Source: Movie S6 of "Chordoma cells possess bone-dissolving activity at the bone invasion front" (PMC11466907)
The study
Chordoma is a rare, slow-growing malignant tumour of the axial skeleton that is associated with bone destruction. The authors examine patient specimens and JHC7 cells, a human line established from a primary sacral chordoma, and compare their properties with those of osteoclasts, the normal bone-resorbing cells.

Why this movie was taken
It is the representative intracellular calcium recording of JHC7 cells, grown on a glass-bottomed dish. Cells carry the calcium indicator Fluo-4 (shown in grey, brighter when intracellular calcium rises). Single panel. A printed label gives the bath solution: "2 mM Ca2+" is buffer with 2 mM calcium, "Ca2+ free" is nominally calcium-free buffer; the first and last frames are both labelled 2 mM Ca2+. Whether these cells had been treated with the cytokine RANKL is not stated. The printed clock runs from 0 to about 1 h 2 min 51 s over 315 frames, so about 12 s per frame if evenly spaced. Scale bar 200 µm.

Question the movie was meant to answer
How does intracellular calcium behave over time in individual JHC7 cells, and does it depend on calcium in the surrounding buffer?

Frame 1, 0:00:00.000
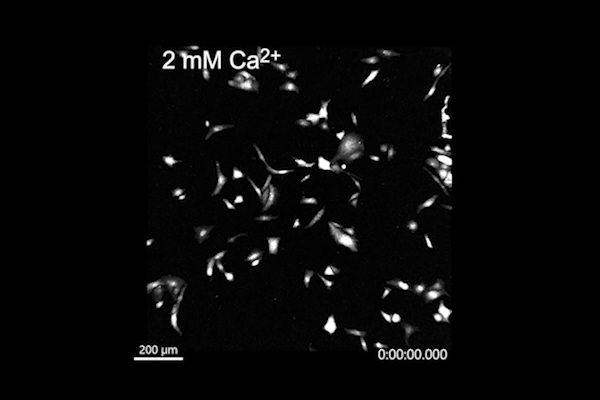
These JHC7 chordoma cells are sitting in calcium-containing buffer, with a large inward calcium gradient across their membranes: about 2 mM outside, against roughly 100 nM in the cytosol of a typical resting cell. In cells generally, pumps in the plasma membrane and endoplasmic reticulum hold cytosolic calcium low. IP3 receptors can release the stored calcium, and entry channels, including store-operated ones, refill the stores. Alternating release and re-uptake can produce repeated spikes. In osteoclast precursors, such oscillations activate calcineurin and NFATc1, the master regulator of the bone-resorbing programme, which is why they are worth looking for in a bone-destroying tumour. Withdrawing bath calcium will test whether any activity needs entry from outside or can run on stores, and restoring it will test reversibility.

The population is sparse and varied at the start: slender spindle cells, compact polygonal cells and a few broad bodies over 100 µm long, which could be single spread cells or tight clusters. Fluo-4 signal already differs widely, from dim spread cells to saturated compact ones. Some may have been caught during a calcium rise, but Fluo-4 is a single-wavelength dye, so cell thickness and dye loading could equally explain this. Only changes within each cell over time will show whether they are oscillating.

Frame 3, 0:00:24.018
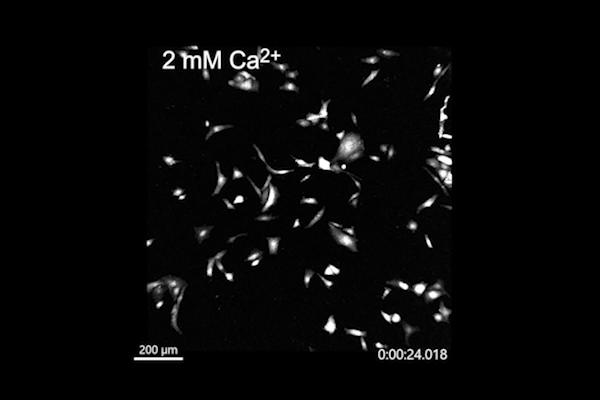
Individual JHC7 cells are moving calcium into and out of their cytosol independently of one another. Over 24 s a star-shaped cell falls steadily from saturated Fluo-4 signal to a moderate level, and a large broad cell and a long spindle process also fade, while a compact cell near the star-shaped one climbs to saturation, along with a curved cell in the central cluster and a bottom-edge spindle cell. Their outlines barely change, so thickness or dye loading cannot explain these shifts, and some of the cells bright at the start were indeed caught during a calcium rise.

Opposite changes in nearby cells argue against a bath-wide stimulus, focus drift or bleaching. The falls probably reflect pumps clearing calcium after release or entry; the rises could come from either source. In one touching pair, the dimmer cell brightens beside its already bright partner, possibly by coupling, possibly by chance. Repeated cycles, needed to call this oscillation, are not yet shown.

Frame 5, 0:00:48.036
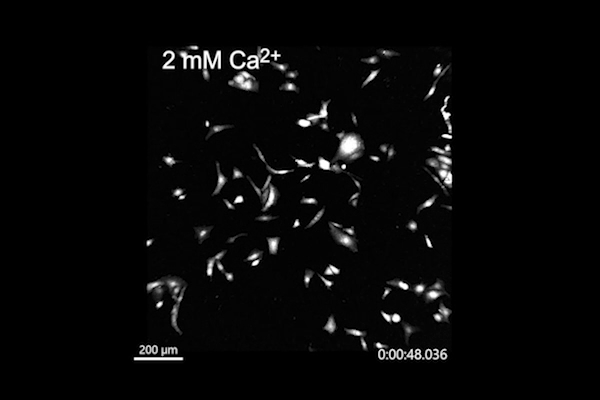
Individual JHC7 cells keep starting and ending calcium rises on their own schedules in 2 mM calcium. The broad cell near the centre of the field goes from moderate Fluo-4 signal to a saturated core within about 12 s, then stays high. Such an abrupt onset suggests regenerative calcium release, probably through IP3 receptors, or a sudden opening of entry channels. Its core looks brightest partly because the cell is thicker there, so this does not locate the source. In the cluster just above, one compact cell climbs more gradually, reaching saturation over the full 24 s.

Meanwhile, a polygonal cell near the bottom edge and a compact cell in the lower-right group fall from saturation, presumably as pumps clear calcium. The small cell bordering the broad one also dims while its neighbour surges, which argues against strong calcium coupling between these two. Rises and falls are now clear, but regular repeats within one cell still need longer observation.

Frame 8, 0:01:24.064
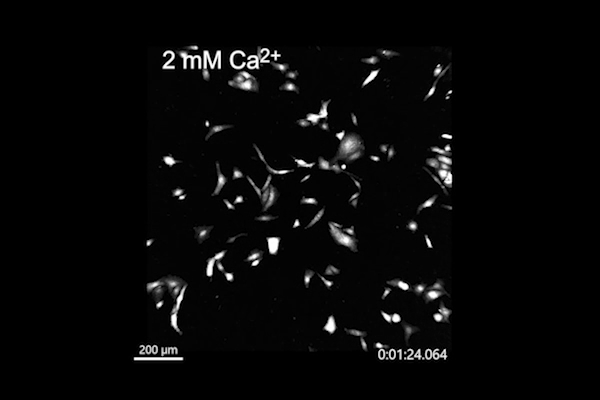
Some JHC7 cells have now completed a calcium cycle and begun another, the first sign of oscillation rather than isolated rises. The polygonal cell near the bottom edge, which had fallen from saturation, stays moderate until the latest step and then saturates again, roughly a minute after its previous high. The small cell bordering the broad one appears to do the same, jumping within about 12 s after its earlier dimming.

The broad cell shows the recovery phase. Having risen in about 12 s, it declines over about 36 s, a fast-on, slow-off shape consistent with abrupt release or entry followed by slower clearance, probably by SERCA and plasma-membrane pumps. Its touching compact neighbour falls faster, within one 12 s step. Elsewhere a spindle cell and a trapezoidal cell stay saturated throughout most of the interval, so rise durations differ between cells. The strand vanishing at the right edge changes shape, so it is probably drifting material. Calcium sources remain unresolved in this buffer.

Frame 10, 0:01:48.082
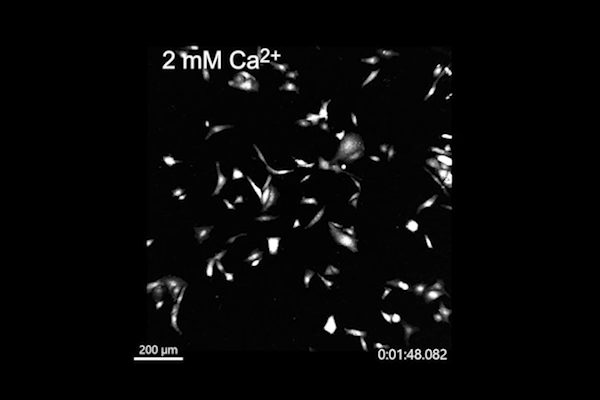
Two touching JHC7 cells in the V-shaped group fire one after the other. The slender arm saturates first, and about 12 s later the adjoining spindle body brightens while the larger cell beside it barely changes. That order would fit a signal passed between neighbours, through gap junctions or locally released ATP, but in a field this active one such pair could be chance. Isolated cells also fire: a round cell with no visible contacts stays moderate for 12 s and then saturates in a single step, so contact is not required for a rise.

Other cells are in slow clearance. The long spindle at the edge of the lower-left cluster and an elongated pair nearby fade progressively over 24 s, probably by pumping into stores and out of the cell. The polygonal cell near the bottom holds its second rise for at least 24 s, which suggests that release or entry continues against the pumps, although saturation hides its true time course.

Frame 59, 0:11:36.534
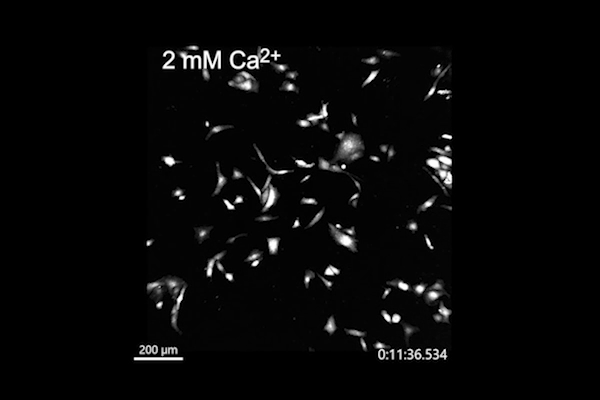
The JHC7 cells are now oscillating in earnest, and their timing is no longer fully independent. About 42 cells raise calcium at least once between 1:48 and 11:36, and most do so repeatedly. The trapezoidal cell starts a new rise every 108–120 s, five times in all, and the bottom polygonal cell keeps a similar two-minute rhythm. Each event lasts tens of seconds and returns to near the same level, so release and entry recover between events and dye loss is small. Stores probably refill in the gaps, helped by calcium entry.

From about 8:30 many of the rises begin together: 29 cells start one between 8:24 and 9:00, and 21 between 10:24 and 11:00. The cells are spread across the field and many do not touch, so gap junctions alone would not explain this; a released signal such as ATP or a repeated bath disturbance could. Loose material at the right edge hops at about the same times, which makes pulsed flow a real possibility, and endothelial cells under flow do release ATP that drives calcium entry (PMC6297820).

In the V-shaped group, the crescent cell fires while the slender arm stays moderate, which weakens the idea of obligatory relay there. Cell outlines barely change, so these spikes do not accompany visible contraction.

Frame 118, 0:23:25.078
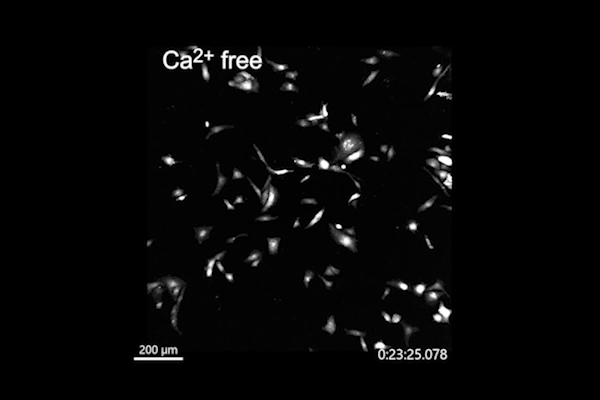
The JHC7 cells keep their shared two-minute rhythm through the rest of the calcium bath, and the last large cluster coincides with the first sign that calcium is leaving. Groups of 20 or more cells rise together about every two minutes from 12:12 onward, and single cells such as the trapezoidal one stay close to that beat. The label switches to calcium-free at 20:25, yet a further cluster at 22:01–22:37 is the largest so far, with about 35 cells starting rises, including the trapezoidal, broad, bottom polygonal and V-group crescent cells.

From about 22:25, cells that had not been spiking lose resting Fluo-4 signal. The elongated cell left of the V-shaped group falls to about half within a minute, and several isolated spindles follow. A steady leak of calcium inward had probably been holding their resting level up, and the two-minute delay suggests that calcium-free buffer took that long to reach the cells. The 22:01–22:37 rises therefore may still have used external calcium, and do not yet show that stores alone suffice.

The broad cell climbs over about 36 s and then dims, leaving the bright specks, probably dye held in organelles, that were already visible between its spikes in calcium buffer. The bean-shaped cell against its lower edge, quiet until now, rises as the interval ends.

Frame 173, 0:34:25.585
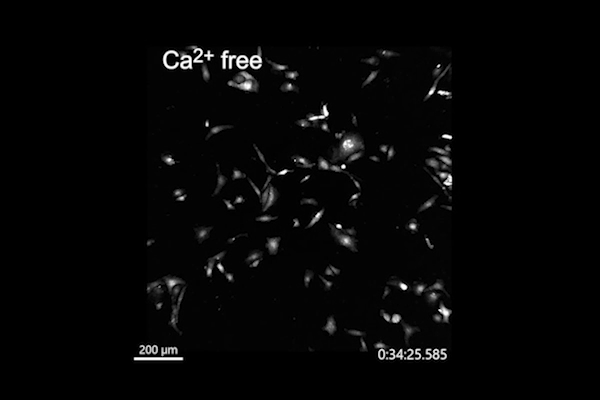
Most JHC7 cells fall quiet over these 11 minutes in calcium-free buffer, but they run down over several cycles. About 17 cells still rise together at 24:01–24:37, the bottom polygonal cell fires again at 25:13 and the V-group crescent cell at about 25:20, after resting signal had already dropped. Internal stores, probably endoplasmic reticulum through IP3 receptors, are the likeliest source of these late rises, although residual calcium cannot be excluded without a stated chelator. Across the field firing then falls to well under a quarter of its earlier rate, as expected if pumps export calcium that entry no longer replaces. Salivary cells likewise lose agonist-driven oscillations when external calcium is removed (PMC5617444).

A few cells do the opposite. The bean-shaped cell beside the broad one, the left-hand star-shaped cell and the small cell below the L-shaped pair had not spiked in calcium buffer, yet each now fires three or more times, about two minutes apart. Low external calcium can open connexin hemichannels, which release ATP (PMC11204158), so these cells may be answering a new signal; that is a guess.

At 33:49 the small cell fires once more together with two distant cells, and a star-shaped edge cell at the lower right brightens near the end. The release machinery therefore survives in some cells.

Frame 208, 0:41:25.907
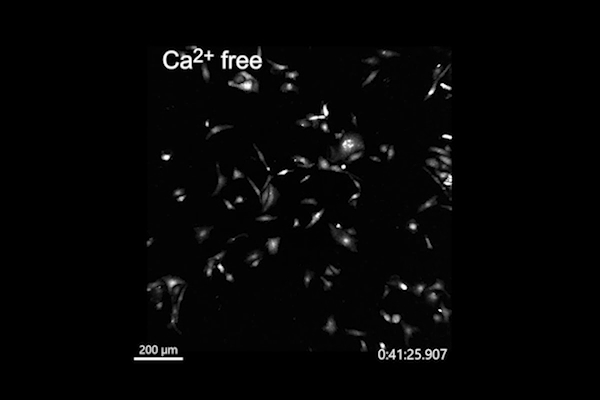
The JHC7 cells are now almost silent. In seven minutes of calcium-free buffer only two cells give a clear brief spike: the bean-shaped cell beside the broad one and a cell in the cluster at the top, both at about 36:20. In 2 mM calcium the active cells had fired about every two minutes. No other cell fires until the small cell below the L-shaped pair begins to rise in the last frame. The star-shaped edge cell at the lower right that had brightened by 34:25 has returned to moderate signal. This strengthens the case that stores alone cannot sustain firing without entry to refill them.

Resting signal falls only a little further, so most of the loss came earlier, with calcium withdrawal. Loose material at the right edge still hops about every two minutes while almost no cell responds, so bath movement without external calcium is not enough to make the population fire. The steadily saturated compact cells are not oscillating; they may be thick, heavily loaded or damaged.

A few cells have also changed shape. An isolated cell at the left rounds into a compact bright body, with a slow Fluo-4 rise lasting several minutes as it does so, and a spindle has withdrawn its end from its bright neighbour, leaving a small bead. Calcium loss may be weakening cadherin or integrin adhesion, but stress or ordinary motility could also explain it.

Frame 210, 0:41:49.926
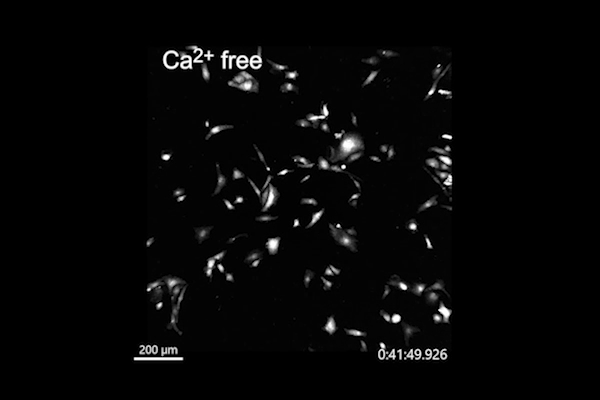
Many JHC7 cells now raise cytosolic calcium almost together, ending the near-silence. About half of the cells in the field, including many that had never spiked, begin to rise within 12–24 s. The trapezoidal cell and the crescent cell in the V-shaped group climb in both 12 s steps, and the broad cell's specks merge into a saturated core. The star-shaped edge cell at the lower right surges within the first step, while the bottom polygonal cell and its neighbouring spindle rise mainly in the second. The small cell below the L-shaped pair instead fires a brief spike and is already back near rest.

Shared timing among widely separated cells points to a common trigger. The label still reads calcium-free, but calcium is probably already returning and entering through store-operated channels opened by store depletion. Drifting material at the upper right shifts at the same moment, consistent with fluid exchange. Similar hops during the quiet period roused few cells, so flow alone is the weaker explanation, although flow-released ATP could still contribute.

The left-hand star-shaped cell barely changes, and a dim star-shaped cell at the lower right that has never spiked stays flat, arguing against a simple focus or illumination shift.

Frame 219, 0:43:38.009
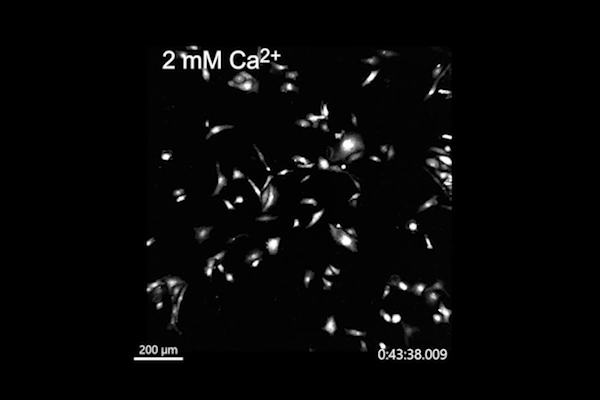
The JHC7 cells now hold high cytosolic calcium in restored 2 mM buffer, and the shared rise is becoming a prolonged plateau in many of them. The trapezoidal cell and the broad cell's core stay near saturation for the full 1 min 48 s, longer than their earlier high phases. A large spread cell between the trapezoidal cell and the right-hand round cell climbs over about 50 s, and the spindle left of the V-shaped group and the compact cell beside the broad one also brighten. Cells whose resting signal had fallen by half on calcium withdrawal recover most or all of it, so that loss was calcium, not dye.

Sustained elevation and slow climbs fit calcium entering through store-operated channels opened by depleted stores, although no channel was blocked to prove it. The label changes about 24 s after the rise began, so returning calcium looks the likelier trigger, with the label lagging the exchange.

A few cells give discrete events instead. The lower strand of the lower-left cluster spikes and is back near rest by about 43:15, and the left-hand star-shaped cell fires its own spike at 43:00, when its neighbours are on the plateau. The crescent cell and bottom spindle fade, presumably as pumps catch up, while the dim star-shaped cell at the lower right remains unresponsive.

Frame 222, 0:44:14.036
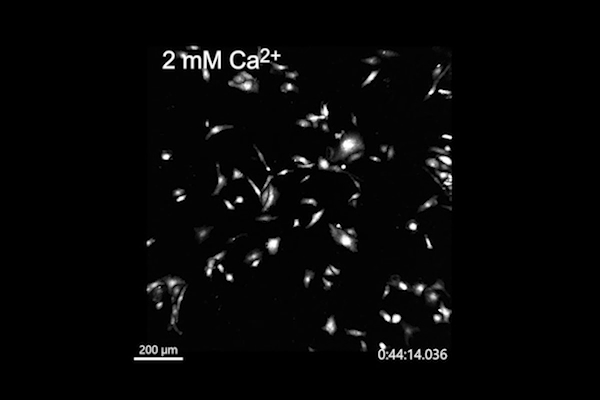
The JHC7 cells remain in the plateau phase, with calcium entry and removal apparently close to balance in most of them, and no cell starts a clear new spike over these 36 s. The trapezoidal cell and the cores of the broad cell and the large spread cell stay high, about two and a half minutes after the shared rise began for the first two. Continued entry, probably through store-operated channels, would explain such a hold better than a single release from stores, although saturation could hide a slow decline.

The left-hand star-shaped cell fades step by step, but this is the falling phase of the discrete spike it fired at about 43:00, so it shows a cell clearing calcium after its own event and not the end of the plateau. The small triangular cell near the V-shaped group and a few other cells dim only slightly. Steady neighbours make general bleaching an unlikely explanation. Rhythmic firing has not returned across the field, so restored calcium has raised cytosolic calcium without yet demonstrably restoring oscillation in most cells.

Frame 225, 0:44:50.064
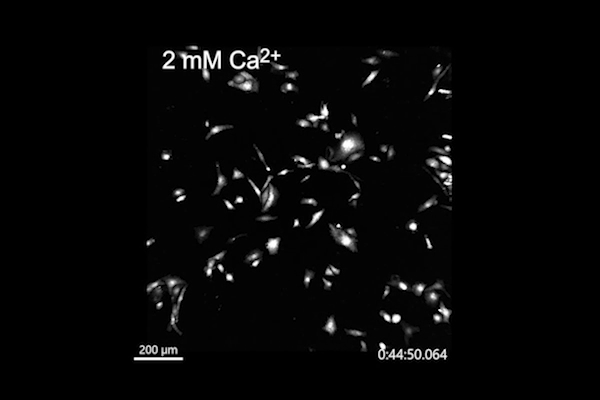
Most JHC7 cells stay on the calcium plateau, and only one shows a clear new rise over these 36 s. The trapezoidal cell and the cores of the broad cell and the large spread cell remain high, about three minutes after the shared rise began in the first two. The left-hand star-shaped cell has stopped fading because it is back at the level it held before its 43:00 spike.

The exception is the lower strand in the lower-left cluster, which had already returned to near rest and now climbs steadily, starting what may be its second event since calcium came back. It suggests that a cell which clears its plateau early can cycle again early. In most other cells, one possible block is that sustained high calcium inhibits IP3 receptors, as known from other cells, so cytosolic calcium may have to fall before they can cycle. Stores may also still be refilling. Saturation could hide small fluctuations in the brightest cells, but moderate cells such as the crescent cell are steady too, so recovery of oscillation remains unproven for the population.

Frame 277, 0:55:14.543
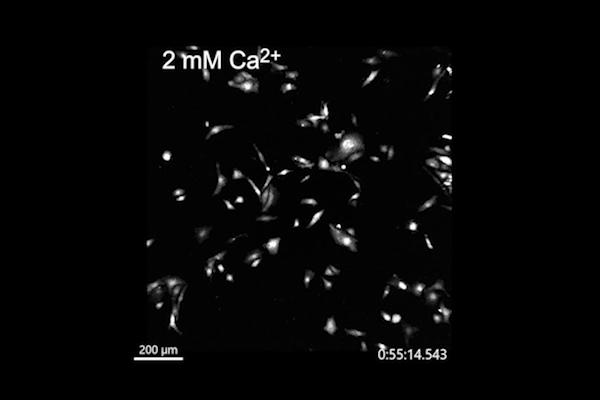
Most JHC7 cells come down slowly from the calcium plateau, and a minority begin to cycle again. Over about ten minutes in 2 mM calcium, the broad cell's saturated core gives way to bright specks, and the crescent and bottom polygonal cells dim, while the trapezoidal cell remains bright. Pumps have probably overtaken entry as stores refilled and store-operated channels closed. Some bleaching could contribute, but it would not explain such uneven changes.

About eleven cells fire during the descent, most of them more than once. They include the two strands of the lower-left cluster, the left-hand star-shaped cell, one of the two touching triangular cells and the star-shaped edge cell at the lower right. In the last 1 min 48 s a triangular cell spikes at 53:38 and falls back, and the long upper strand of the lower-left cluster rises over about 24 s to a peak at 54:38–54:50. The adjoining lower end is bright by 55:14, so this could be a wave along one cell or a signal passed between touching cells. Calcium release or entry can therefore still switch on and off repeatedly, which is real oscillation in these few cells, although firing across the field is still far below its initial level. The rounded cell at the left is now brighter and more compact, possibly from stress.

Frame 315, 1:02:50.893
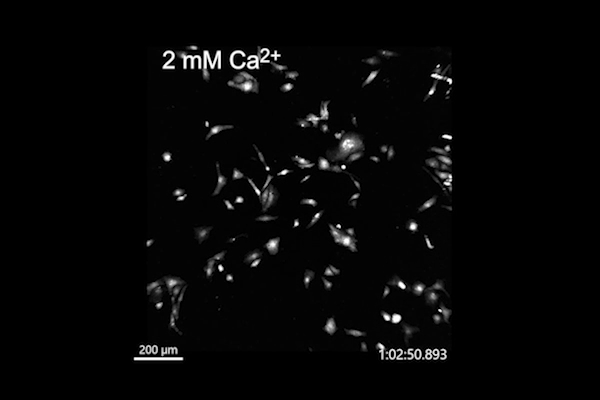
Oscillation is partly recovering in the JHC7 cells after about 20 minutes back in 2 mM calcium, and some rises are again shared. About 26 cells fire at least once in these last seven and a half minutes. Fourteen start a rise together at 59:51–1:00:27, including the trapezoidal, broad and large spread cells and the left-hand star-shaped cell, and ten more rises begin at 1:01:39–1:02:14. Most are smaller than in the first bath, and most cells sit at moderate or low calcium between them.

In the second group, the star-shaped edge cell at the lower right brightens at about 1:02:14 and fades within roughly 24 s, while the larger of two touching round cells climbs in the same step and stays high. The upper-left spindle and the trapezoidal cell also rise and fall back, so release or entry still operates against clearance. A central spindle drops to low calcium after the first group, probably through pumping.

Overall, the cells oscillate about every two minutes in calcium, continue for a few cycles without it and then fall nearly silent, supporting external entry as necessary to sustain activity. Restored calcium first gives a plateau, then revives oscillation at about a third of the initial rate; incomplete recovery, receptor desensitisation, stress or bleaching could explain the shortfall. These data do not identify the channels or link the signals to bone resorption.

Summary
JHC7 chordoma cells generate repeated calcium rises, probably by releasing stored calcium and refilling the stores through entry from outside. In 2 mM calcium (0:00–20:25) about 42 of 88 measured cell regions fired more than once, with a median interval of two minutes; a typical rise took about 24 s and lasted about 36 s. Neighbours were often out of step at first, but from about 8:30 many widely separated cells began their rises together.

The calcium-free label appears at 20:25, but resting signal began to fall only at about 22:25, after one last large cluster of rises had begun. Many cells then fired for one or two more cycles, and the population was nearly silent from about 34:25 to 41:25. From 41:37 about half the cells rose together, just before the label changed back. A plateau of several minutes followed, which fits store-operated entry. A minority resumed cycling during the slow decline, and by 1:00–1:02 groups of 10–14 cells were rising together again.

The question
The movie answers this largely, for one dish. Individual JHC7 cells oscillate, some with a regular beat: the trapezoidal cell fired eleven times at about 113 s intervals. External calcium is needed to sustain this but not for each rise, since cells fired at 24:01–25:20 after resting signal had fallen, and a few as late as 33:49 and 36:20. Firing dropped from about 1.9 to about 0.02 rises per region per 10 min at the end of the calcium-free period. Restoration is partial: the rate over the last 12 minutes is about 0.6, and 14 of the original 42 regions fired at least twice after calcium returned. Saturation, modest bleaching (a cell that never spiked lost about 30% over the hour) and the lack of a constant-calcium control limit the conclusion. RANKL status is not stated, so the movie does not show what drives the oscillations.

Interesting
1. Rises cluster every two minutes from about 8:30, and loose material at the right edge hops at about the same times. Pulsed flow may be pacing the cells, perhaps through ATP, so their shared rhythm may not be intrinsic. The clustering is clear; its cause is not. Hops during the calcium-free quiet roused few cells. Test by recording without flow, by varying the pulse interval and with apyrase.

2. Restored calcium produces a nearly shared rise and plateau instead of spikes. Depleted stores may have opened entry channels in many cells at once. Confidence is moderate, because flow or released ATP could contribute. Test with STIM1/ORAI1 knockdown, calcium add-back after thapsigargin, and a calcium-free solution exchange as a flow control.

3. At least three cells silent in calcium buffer fire repeatedly only after calcium is withdrawn (about 23:00–30:00). Low calcium can open connexin hemichannels that release ATP (PMC11204158). The events are clear, the mechanism a guess. Test with hemichannel and purinergic blockers.

4. The broad cell's core shows bright specks between spikes, already in the first calcium bath by 12–20 min, and they merge during rises. Dye may be trapped in organelles, or lie around the vacuoles known in chordoma cells. Other recordings of this study show JHC7 cells fusing, so the cell may be multinucleate. Test with cytosolic GCaMP, organelle dyes and a nuclear stain.

5. A left-hand cell rounds and a spindle withdraws by 41:25, and neither recovers by 1:02:50. Calcium-dependent adhesion may have weakened, but with two cells confidence is low; stress or motility could explain it. Test with cadherin and integrin imaging, viability dye and constant-calcium controls.

